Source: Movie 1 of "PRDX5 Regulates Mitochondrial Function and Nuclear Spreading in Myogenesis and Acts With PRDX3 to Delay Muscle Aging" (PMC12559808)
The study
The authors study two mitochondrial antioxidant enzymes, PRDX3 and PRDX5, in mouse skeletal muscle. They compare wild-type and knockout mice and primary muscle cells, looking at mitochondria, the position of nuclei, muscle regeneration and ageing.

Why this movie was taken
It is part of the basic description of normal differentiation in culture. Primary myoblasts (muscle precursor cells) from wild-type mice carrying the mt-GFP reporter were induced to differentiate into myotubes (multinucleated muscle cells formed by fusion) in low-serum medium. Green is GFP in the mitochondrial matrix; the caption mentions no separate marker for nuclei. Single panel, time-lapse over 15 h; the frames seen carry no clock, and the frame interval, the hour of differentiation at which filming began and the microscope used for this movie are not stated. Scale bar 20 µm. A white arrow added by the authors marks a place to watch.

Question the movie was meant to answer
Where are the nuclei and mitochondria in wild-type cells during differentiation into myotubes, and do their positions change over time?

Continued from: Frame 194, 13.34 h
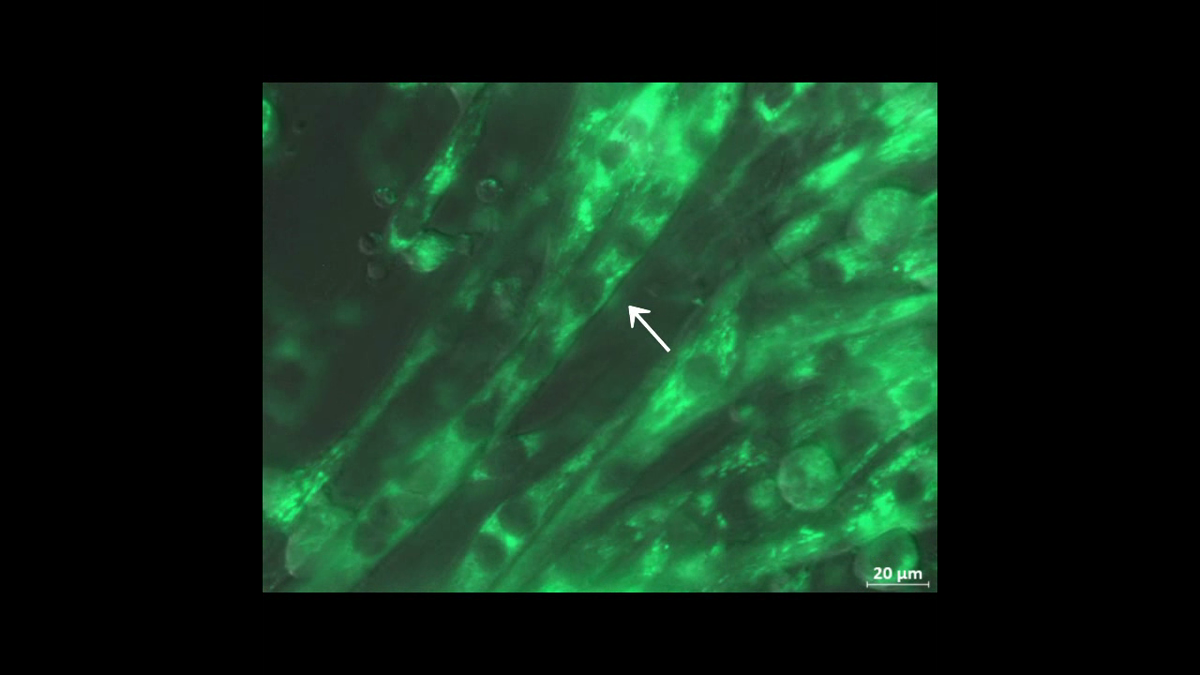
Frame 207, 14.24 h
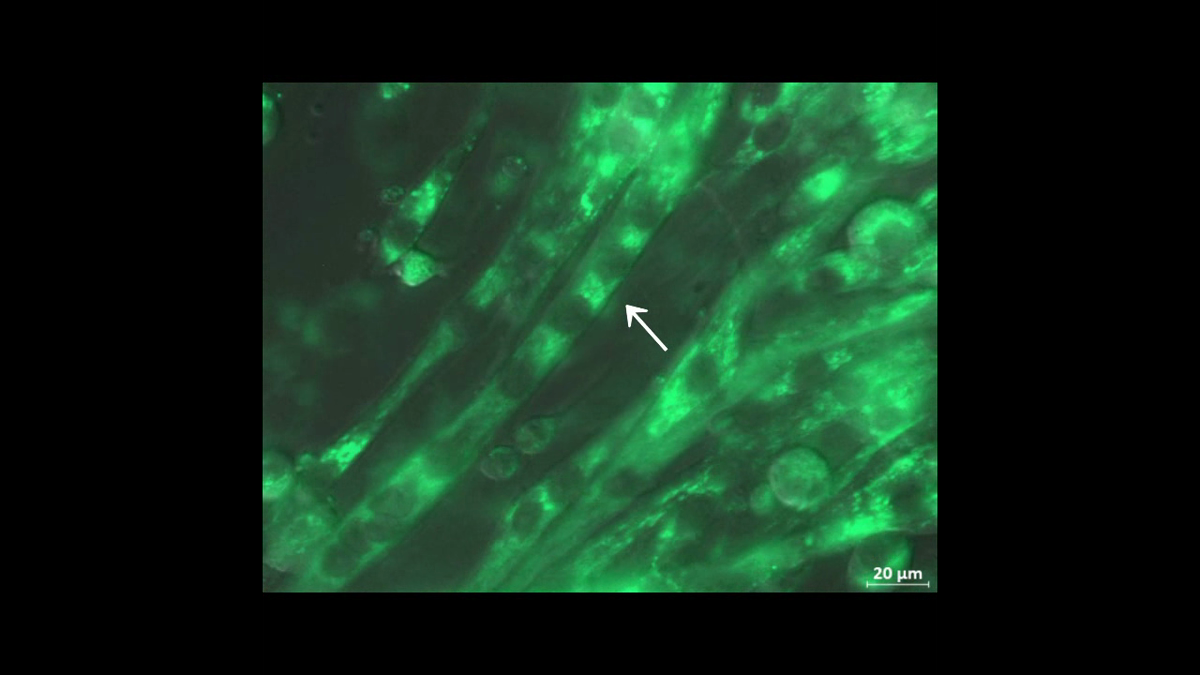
The thick myotube now moves its file of presumed nuclei nearly as a block, with the mitochondria packed between them. Five gaps in the file each shift about 7–11 µm toward the tapered end, mostly after 13.6 h, and keep their spacing within 1–3 µm. The three mitochondrial clusters near the arrow move the same way by about 7, 12 and 9 µm, and their spacing evens out from about 16 and 24 µm to 21 and 21 µm. So the nuclei keep their order more rigidly than the mitochondria between them. The ringed reference gap stays almost fixed. Farther down, a cluster and its adjacent gaps travel about 10–13 µm, so some stretching accompanies sliding of the myotube or its cytoplasm. Independent transport of each nucleus becomes less likely here, and my emphasis on stretching alone was too strong.

A dark cleft opens between this myotube and its upper neighbour from about 13.8 h, strengthening the view that they remain separate.

Beside the myotube, a flat, weakly labelled cell gives way to two rounded bodies about 11 µm wide by 14.10 h. Division of an unfused myoblast, death or refocusing could explain them. In the lower myotube, the paired gaps and their bridge give way to one ringed gap, perhaps through focus.

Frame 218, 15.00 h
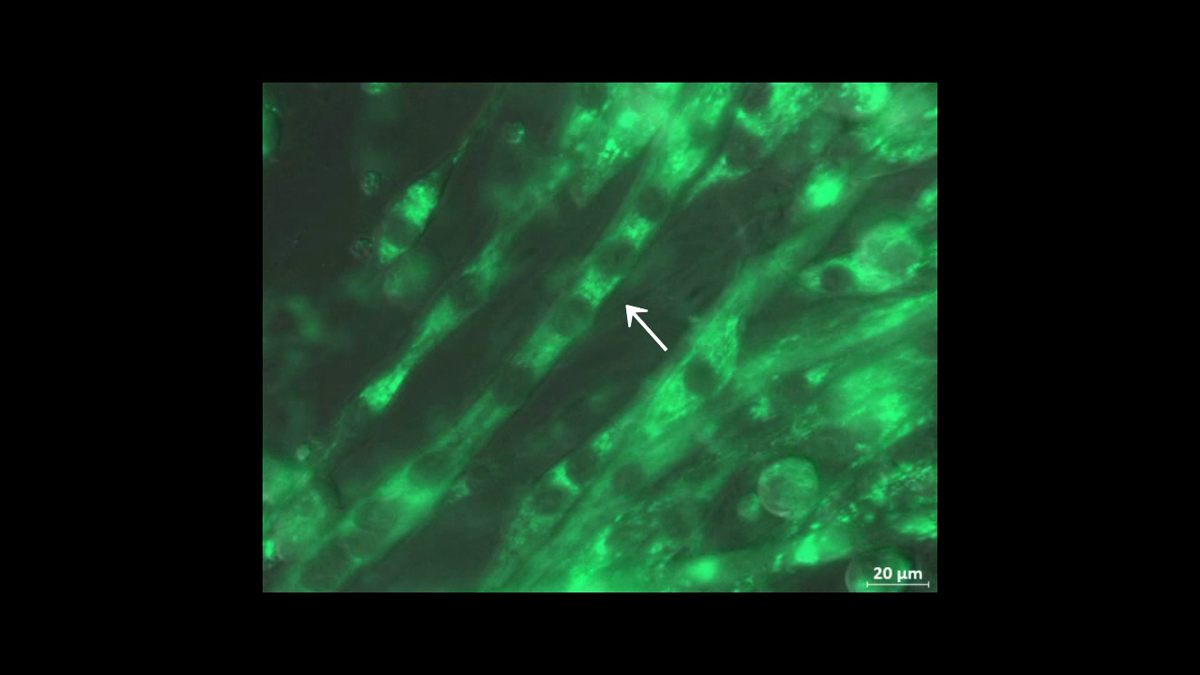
The thick myotube's block movement has stopped, and it ends the movie with presumed nuclei in a spaced file, separated by packed mitochondria. The three clusters near the arrow shift only about 1–3 µm, while the oval gaps between them sharpen, partly through focus. Farther down, a cluster moves some 6–10 µm toward the tapered end, so local stretching or transport continues there.

Across the cleft, the slender neighbour retracts or reorganises its lower end. Its leading mitochondrial cluster travels about 22 µm back along the axis, roughly 14 µm of that by 14.52 h, whereas clusters higher up move only 7–8 µm the same way. The cell's mitochondria thus bunch together, leaving a dim process behind. The cleft widens, further evidence that no fusion has occurred here.

The two rounded bodies disappear by about 14.65 h, leaving a granular remnant; death or detachment now fits better than division, though daughter cells could have flattened. In the lower myotube, paired gaps with a mitochondrial bridge are visible again, so their earlier loss was probably due to focus.

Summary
Wild-type muscle cells elongate, slide past one another and rearrange nuclei and mitochondria, probably through adhesion, contraction and microtubule motors. Nuclei are inferred from mitochondria-bordered gaps. From 0 to about 3 h, spindle-shaped and rounded cells mostly move nucleus and mitochondria together, while a tube-shaped cell shows a row of gaps by 3.3 h. From 4.4 to 7 h, the thick myotube's presumed nuclei travel toward its blunt end and crowd into staggered rows. From about 7.2 h, mitochondria come to lie between them. Between 10.5 and 12.2 h the file spreads toward both ends around a nearly fixed middle, and by 13.3 h the myotube is narrow and the file single. The file then shifts 7–11 µm nearly as a block and almost stops by 15 h, with local movement continuing farther down. In the left myotube, two presumed nuclei join the row (4.4–5.9 h), then gaps and mitochondria separate again as it narrows. Stretching, cytoplasmic flow and motor transport could all contribute. No fusion event was demonstrated, although one cell's signal merged into haze at the thick myotube's tip; some rounded cells disappeared, probably by death or detachment.

Label times are uneven: playback slows about threefold at 3.46 h and frames between recorded images are blends, so labels up to then probably span about half the recording.

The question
The movie answers this partly. In apparently mononucleated cells, mitochondria ring or cap the presumed nucleus (2.42 h). In the thick myotube, presumed nuclei are crowded and poorly resolved at 6.98 h, staggered and partly spaced at 10.51 h, and in a single file along the axis at 15.00 h, with dense mitochondria between them. Positions therefore do change: nuclei first gather, then spread, and mitochondria fill the spaces. The final file looks axial rather than peripheral, although this view cannot establish depth. In the study's Hoechst-stained movie, nuclei also occupy mitochondria-poor ovals, which supports the inference. Missing nuclear and membrane markers here, focus changes, overlap and reliance mainly on one myotube limit the answer.

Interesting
Spreading goes both ways. Five matched gaps span about 54 µm at 10.51 h, 63 µm at 11.27 h and 80 µm at 12.24 h, upper ones moving up, lower ones down. In other myotubes, nuclei spread less without Nesprin-1 (PMC5640514), and microtubules growing from nuclei could push them apart; stretching would also do it. I am fairly confident of the divergence, less of each match. Labelled nuclei with acute motor inhibition would test it.

Nuclear alignment accompanies narrowing: the thick myotube's width falls from about 22 to 13 µm between 6.98 and 15.00 h as staggered gaps become one file. Confinement may help order nuclei. I am moderately sure of the association, not the cause. Micropatterned lines of different widths would test it.

The slender neighbour's leading mitochondrial cluster retreats about 22 µm after 14.24 h, leaving a dim process. This could be cell retraction or selective mitochondrial withdrawal; I am unsure which. A membrane label and a cytosolic marker would tell.

